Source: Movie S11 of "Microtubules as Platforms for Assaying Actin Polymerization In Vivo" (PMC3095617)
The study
The authors fuse candidate actin regulators to a microtubule-binding domain (MBD, from the C-terminus of human MAP4), express them in cultured cells, and look at actin and the Arp2/3 complex in live and fixed cells.

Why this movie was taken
It tests a fragment of cortactin, the N-terminal residues 1-84 of the mouse protein, which contain its Arp2/3-binding surface. Cells, by the paper's methods B16-F1 mouse melanoma, co-express EGFP-MBD-Cttn 1-84 and mCherry-actin. Live wide-field epifluorescence at 37°C, on laminin-coated glass. Two grey panels show the same field: left, labelled MBD-Cttn 1-84, the EGFP fusion protein; right, labelled Actin, mCherry-actin. Brighter means more of the tagged protein. 50 frames; a clock in seconds is printed at lower right of the actin panel, with no number visible in the first frame and 490 s in the last. Scale bar 10 µm.

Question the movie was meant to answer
Where are the cortactin fragment and actin in the cell over time, and how do their distributions compare?

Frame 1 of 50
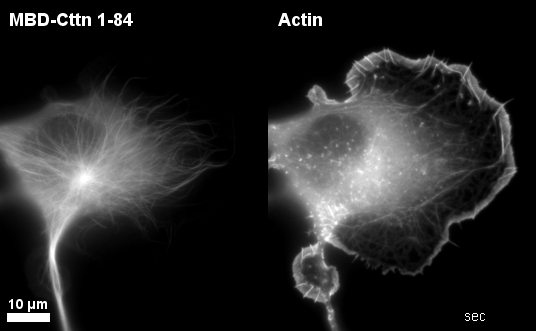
This is a B16-F1 melanoma cell, probably polarised for migration, with a broad lamellipodium on one side and a long, thin process on another. In such cells, the Arp2/3 complex nucleates branched actin at the leading membrane, where polymerisation pushes the edge outward, while microtubules radiate from a centrosomal organising centre. Cortactin's N-terminal region binds Arp2/3, but residues 1-84 lack the actin-binding repeats and the SH3 domain. Anchoring this fragment to microtubules asks whether it can gather Arp2/3 and drive actin assembly at an ectopic site. If so, actin should appear along microtubules.

At the start, the fusion decorates a microtubule array that converges on a bright focus beside the nucleus and sends a tight bundle down the process, so the MBD is doing its job. Actin keeps a different layout: a narrow lamellipodial band crossed by microspikes, a sparse filament meshwork behind it, and scattered puncta, perhaps endocytic or vesicle-associated. A small ruffling-type fan with its own microspikes also sits on the process. Most microtubules stop short of the actin-rich edge, and actin shows no obvious copy of their radial array. The central actin haze overlaps the microtubule focus, but cell thickness in wide-field could explain it. Arp2/3 itself is not labelled here.

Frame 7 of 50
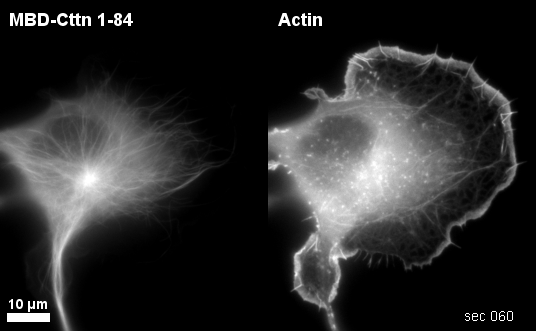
The cell keeps building actin at its membrane rather than on its microtubules, and its body begins to move toward the lamellipodium. In one minute the upper front advances by 1-2 µm and rounds out, while the lower margin near the process draws back by up to about 3 µm, leaving short spikes. Outward polymerisation is therefore winning on one side, and retrograde flow or contraction probably on the other. The organising centre and nucleus shift about 1 µm forward as the broad, microtubule-filled trailing base narrows, so the rear is probably being pulled in too.

The fastest remodelling is at the base of the process. Short, bright actin rods there thin out within about 30 s, as the small fan loses its rounded outline, lengthens and spreads against the cell body. Disassembly or loss of tension at this neck could explain it. The microtubule bundle running through the neck stays decorated with fusion, loosening only slightly, so the amount of fusion there does not set the amount of actin. So far the tethered fragment shows no sign of building actin, though Arp2/3 recruitment without nucleation remains possible.

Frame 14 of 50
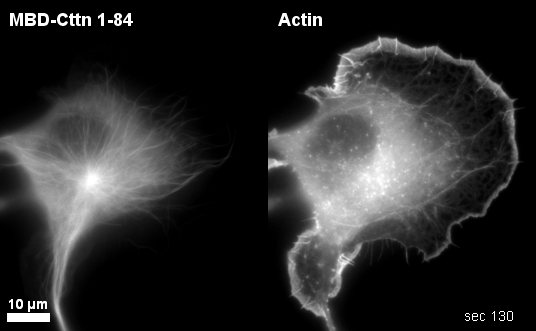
The cell is moving forward as a whole, extending membrane-based actin on one side while withdrawing its lower margin and rear. Over 70 s the upper front advances 1-2 µm, whereas the far front barely moves, so assembly there is probably balanced by retrograde flow. The lower margin draws back 2-3 µm or more beside the process, leaving thin spikes that could be retraction fibres. The trailing margin retracts by a similar amount, and the organising centre gains another 0.7 µm or so, consistent with rear contraction. On the upper flank, microspikes become more numerous, and their inner ends bend behind the lamellipodium, as expected if flow sweeps them sideways and rearward.

The fan on the process also enlarges. The fusion-rich microtubule bundle crosses it and splays slightly, yet actin stays at the rim and in scattered puncta, with no matching filament. At the far front, microtubules that curled along the edge shorten by about 1 µm while the edge itself holds.

One long actin bundle in the lower lamella does run roughly along a microtubule bundle. It reaches toward an edge microspike, so guidance or crosslinking is as plausible as nucleation by the tethered fragment.

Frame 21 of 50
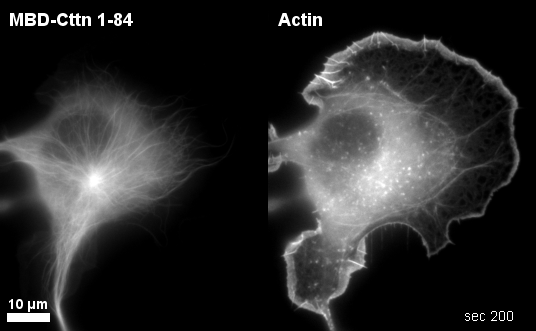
The cell's main actin assembly is now on its upper flank, where the lamellipodium spreads sideways past the nucleus. Over 70 s it advances about 3-4 µm, fills the notch there and absorbs the small ruffle below. Microspikes move with this edge, and some converge near its lower end into bright, V-shaped bundles, probably through lateral drift and filament crosslinking. The fusion barely reaches this new sheet, so dense, fusion-decorated microtubules are not needed where actin assembles most vigorously. Endogenous Rac-WAVE signalling to Arp2/3 is the likelier driver.

The lower margin instead withdraws by up to 4 µm into a smooth arc, leaving faint retraction fibres, while the point beside it hardly moves. Contraction between adhesion-pinned sites would produce this shape. The trailing margin also retracts about 2 µm, and its base narrows.

The fan broadens by extending its rim on both sides. Its puncta include a short row lying across the microtubule bundle rather than along it. The microtubule array is being reshaped: tips at the far front withdraw by nearly 2 µm although the actin edge there holds, and individual microtubules splay into the fan. No actin copy of them appears.

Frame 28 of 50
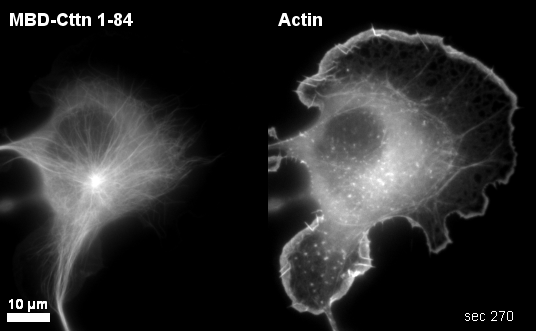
The cell keeps its actin assembly at the membrane, but the front is slowing and its microtubules are pulling away from it. Over 70 s the upper flank and crest gain only about 1-2 µm and the far front barely moves. Behind that stationary edge, the curled microtubules that had reached furthest disappear or withdraw by several micrometres, so microtubule loss here precedes any loss of the sheet. At the rear, the trailing base narrows to about half its width, and its microtubules gather into a tight bundle, completing a concave trailing margin.

The bright V-shaped microspike bundles beside the nucleus thin out, and a small rounded lobe forms at the flank's lower end, so those bundles are transient, probably dismantled or dispersed by flow. The lower outer margin becomes notched as parts withdraw, while the pinned point widens into an actin-rimmed tab and the retraction fibres beside it fade.

The fan rounds out as its rim spreads, and its puncta multiply roughly in step with its area. The row noted earlier disperses into dots scattered both on and away from the fusion-decorated bundle. Endocytic or vesicle-associated actin would fit better than nucleation along microtubules, though their identity is unproven.

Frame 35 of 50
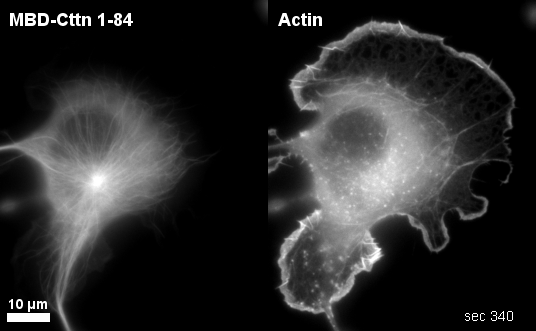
The cell suddenly gives up part of its lower front while ruffling elsewhere, so protrusion is becoming more uneven. Within the first 10 s the small notch in the lower outer margin opens into a bay 3-4 µm across, where a low-actin gap lay just behind the edge. It then widens slowly, with an actin-rimmed arm on one side and a curled lobe on the other. The opening is about ten times faster than the advancing edge, so the sheet probably let go under tension, through adhesion loss or rupture, rather than by disassembly alone. The front beside it thins and becomes jagged, while the upper crest and flank gain another 1-3 µm.

The fan's rims thicken and brighten, first on its inner side and later on the opposite side, and microspikes crowd the inner corner. This suggests ruffling, with folded membrane adding to the apparent actin. More single microtubules peel from the fusion-decorated bundle into the fan but gain no matching actin filaments, again giving no sign that residues 1-84 drive assembly there.

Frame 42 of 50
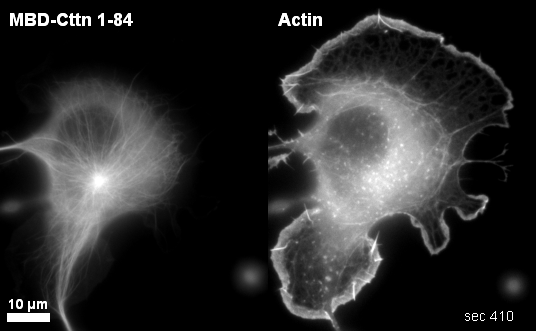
The cell loses the sheet beside the bay in one abrupt step while continuing to protrude elsewhere. The jagged front there thins for about 20 s, then between 360 and 370 s a second bay about 6 µm across opens. The arm between the two bays is left as branched retraction fibres tipped with small actin remnants. The new edge bows inward between anchored points and keeps creeping toward the nucleus. Such a sudden opening fits release of a tensed sheet, by adhesion failure or rupture, after lamellipodial assembly weakened. The last fusion-decorated bundle pointing into this region bends along the new edge only after the opening, so here the microtubules probably follow the retreat.

The upper crest and flank advance about 1-2 µm. The fan gains similar ground in places as its rims widen into smoother lamellipodial bands, and its crowded inner-corner microspikes merge into one thick spike, probably by lateral drift and crosslinking.

Faint actin filaments run lengthwise through the fan, some near the microtubule bundle. Alignment, or weak fluorescence crosstalk, could explain them; they remain far dimmer than the rim and do not reproduce the fusion's array.

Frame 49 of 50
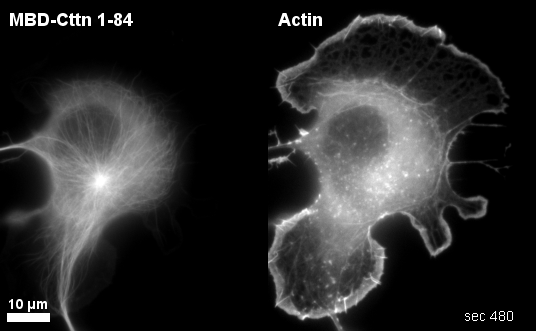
The cell continues to turn over actin along its margins without building an actin copy of its microtubule array. Over 70 s the flank gains about 1-1.5 µm and the crest loses its prominent spike as its edge thickens irregularly, suggesting mild ruffling. The front beside the bays still withdraws, by 3-4 µm at most. A third, smaller window opens there between 420 and 430 s, leaving a strand, while older retraction fibres lose side branches and fragment. The sheet is thus failing piece by piece.

In the fan, the thick inner-corner spike thins and is absorbed into the rim within about 50 s, so this bundle too was transient. The inner rim pushes out by roughly a micrometre. Lengthwise actin filaments become clearer inside the fan. Some run roughly parallel to microtubules, but the brightest fusion-decorated bundle has no equally strong actin partner, so shared alignment remains more likely than nucleation.

The fusion array keeps its radial layout, but its front tips pull back another micrometre and bend along the concave edge, and the trailing bundle thins further. Microtubule-tethered residues 1-84 appear insufficient for visible actin assembly here, although Arp2/3 recruitment remains untested.

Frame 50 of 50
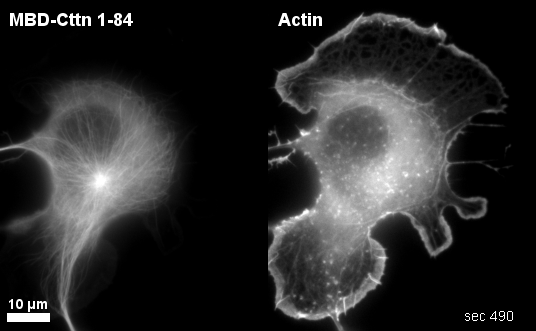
Over these last 10 s the cell keeps its overall layout, so only its fastest actin dynamics register. The fan's inner rim moves out by about half a micrometre or less, carrying its microspikes along, while the rim near the neck becomes more uneven and beaded, perhaps mild ruffling. Some puncta in the fan and around the nucleus change position or fade while others persist, so part of this population moves or turns over within seconds, still without lining up on the microtubules.

The fusion's array is essentially unchanged. Its brightest point, the organising centre, has no equally sharp actin focus, only broad haze, which favours cell thickness over local assembly.

The movie's answer is that the fragment stays on microtubules while actin assembles mainly at membrane edges. In this cell, tethered residues 1-84 produce no visible actin copy of the array. They may still bind Arp2/3 there without activating it, which would need Arp2/3 labelling to test.

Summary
This migrating melanoma cell builds actin at its margins, probably through Rac-WAVE-Arp2/3 signalling, while the fusion decorates microtubules radiating from a perinuclear organising centre.

At the start, a broad lamellipodium with microspikes surrounds the front, and a small fan sits on the microtubule-filled process. By 130 s the crest has advanced and the lower margin has withdrawn. From about 130 to 270 s the upper flank spreads past the nucleus. The lower front then fails in abrupt steps: one bay opens between 270 and 280 s, a larger one between 360 and 370 s and a small window between 420 and 430 s, leaving retraction fibres. Adhesion loss or rupture of a tensed sheet probably causes this.

Meanwhile the cell body moves forward. The organising centre and nucleus shift about 4 µm, mostly in the first half, while the broad trailing base retracts to a thin stalk and its microtubules condense into a bundle. The fan grows from roughly 10 to over 25 µm across; its microtubules splay, and faint lengthwise actin filaments appear late.

The array keeps its radial layout, but its front tips withdraw about 9 µm in all, most of it by 270 s.

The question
The fragment stays on microtubules throughout, brightest at the organising centre and along the process bundle. Actin is mainly in lamellipodia, microspikes, a lamellar meshwork and puncta. The advancing upper sheet contains little fusion, and the brightest microtubules have no equally strong actin partner.

For distribution, the answer is clear in this one cell: there is no visible actin copy of the array. In the companion movie of MBD-VVCA, actin copies the microtubules closely (fine-detail correlation about 0.85). Here it is about 0.1-0.3, similar to the inactive MBD-VV control (0.2), so this weak match is no evidence of assembly. For mechanism, it is partial. Arp2/3 is unlabelled here; in the companion movie of the same fusion with the Arp2/3 subunit p16B, the subunit marks puncta and the cell edge but not the microtubules, so strong recruitment looks unlikely, though weak binding could be hidden by central haze. In vitro, cortactin's weak nucleating activity on its own requires the actin-binding repeats that this fragment lacks (PMC3762189), which fits the absence of assembly.

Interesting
1. Microtubules withdraw before the front fails. Their tips are already 6-7 µm back at 270 s, while the far actin edge has not moved; the last bundle bends along the new edge only after the second bay opens. Retrograde flow or contractile arcs could sweep microtubules back, or microtubule loss could weaken the front. Fairly confident in the order, since the fusion's overall signal barely fades; low in cause. Test with a plus-end marker, flow measurement and myosin II inhibition.

2. The fan expands as the lower front and rear retreat. The regions may compete for membrane, tension or actin regulators. The growth is certain; the link is a guess. Test by locally photoactivating Rac in one region and measuring the other.

3. The lamella is riddled with rounded, low-actin gaps. They are present from the start and take up about 30% of the sheet for most of the movie, but some look larger from about 270 s, and the first bay opens where one lay just behind the edge. Gaps could be weak points that tear under contraction, or vesicles that exclude actin. The coincidence is clear once; the cause is unsure. Test with membrane and adhesion labels and faster imaging.

